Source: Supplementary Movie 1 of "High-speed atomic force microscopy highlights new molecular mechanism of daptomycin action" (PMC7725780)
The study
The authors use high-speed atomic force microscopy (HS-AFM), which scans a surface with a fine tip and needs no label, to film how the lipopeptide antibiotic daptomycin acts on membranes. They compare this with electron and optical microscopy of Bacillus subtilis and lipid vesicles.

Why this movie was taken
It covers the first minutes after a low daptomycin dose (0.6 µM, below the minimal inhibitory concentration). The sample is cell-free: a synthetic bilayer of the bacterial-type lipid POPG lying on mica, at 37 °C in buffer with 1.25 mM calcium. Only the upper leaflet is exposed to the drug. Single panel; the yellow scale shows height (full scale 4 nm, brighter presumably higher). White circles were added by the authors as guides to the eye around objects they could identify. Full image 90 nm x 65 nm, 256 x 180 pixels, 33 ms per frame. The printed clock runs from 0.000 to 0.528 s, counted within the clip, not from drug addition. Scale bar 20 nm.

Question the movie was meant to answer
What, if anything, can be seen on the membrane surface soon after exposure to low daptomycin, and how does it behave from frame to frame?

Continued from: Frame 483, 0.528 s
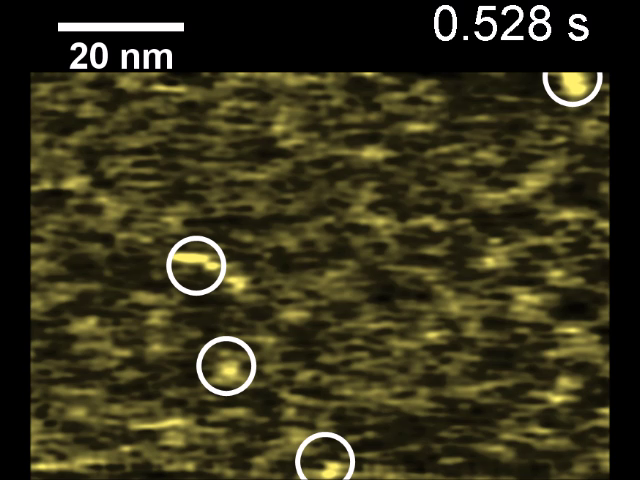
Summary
In other work, calcium and phosphatidylglycerol drive daptomycin into the membrane, where it oligomerises (PMC7168178); surface binding is fast and reversible, insertion slow (PMC12129450). This cell-free POPG leaflet offers only lipid, calcium and drug, so the small raised objects on it are probably daptomycin oligomers, though the clip has no drug-free control. Twelve sites were marked at 0.000 s, mostly bumps about 4–5 nm across. Marked sites fell to three by 0.132 s, then stayed between two and five; the clearest bumps changed much less, with two to four very tall marked ones in every scan but the last. Almost every 33 ms scan rearranged them. A few may have survived, for example near the lower edge from 0.297 to 0.396 s, and two in the right half from 0.396 to 0.429 s. Neighbours came within 5–8 nm at 0.264 s, but no cluster remained at 0.297 s. One lobed bump at 0.429 s was replaced by two at 0.462 s. The last scan, at 0.528 s, still showed four separate sites, with no growing aggregate or lasting pore.

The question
The movie answers it partly. Small, scattered objects probably stand above the leaflet. The compact bumps at 0.000, 0.297 and 0.429 s are among the most convincing, whereas the weakest circles barely exceed the background, and one at 0.033 s does not. Their behaviour is clearer: positions rarely persist for 33 ms, and gatherings such as that at 0.264 s do not grow. Marked bumps lay within 5 nm of one in the previous scan 12 times in 70, against about 6 expected from shuffled scans, so some slow survivors are likely but few individual tracks can be trusted. Where a bump vanished, its place was no higher in the next scan than at unrelated times, so most bumps do not visibly shrink on the spot. The movie cannot tell movement from detachment, disassembly or fresh binding, because steps are comparable with the spacing between objects. It does not identify the objects chemically, give their stoichiometry, or rule out brief pores or later change; another movie of the study, tens of minutes into low-dose exposure, shows mobile dimples rather than bumps.

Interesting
The fall from twelve marked sites to three within 0.13 s is mainly a loss of faint sites: marked bumps standing clearly above the background fell only from five or six to three, and at 0.231 s, with two circles, several uncircled features were comparably prominent. I read it as selective marking plus some real turnover, with moderate confidence. Blinded automatic detection over longer clips, with drug-free and calcium-free membranes, would test it.

Some bumps are lobed or pinched (0.297, 0.429 s), and one gave way to two about 6 nm apart (0.462 s). Small oligomers may touch weakly and separate, a possible early step in assembly. Confidence is low, because one particle hopping during the scan, or chance replacement, could look similar. Faster scanning of smaller areas, at several drug doses, would separate these.

Thin sloping ridges up to about 30 nm long appeared for single scans (0.066, 0.297, 0.363 s). I favour particles swept along by the tip, with moderate confidence; scan disturbance or brief filaments remain possible. Changing scan direction, speed and force would help: true filaments should keep their orientation and length, while swept tracks should change.

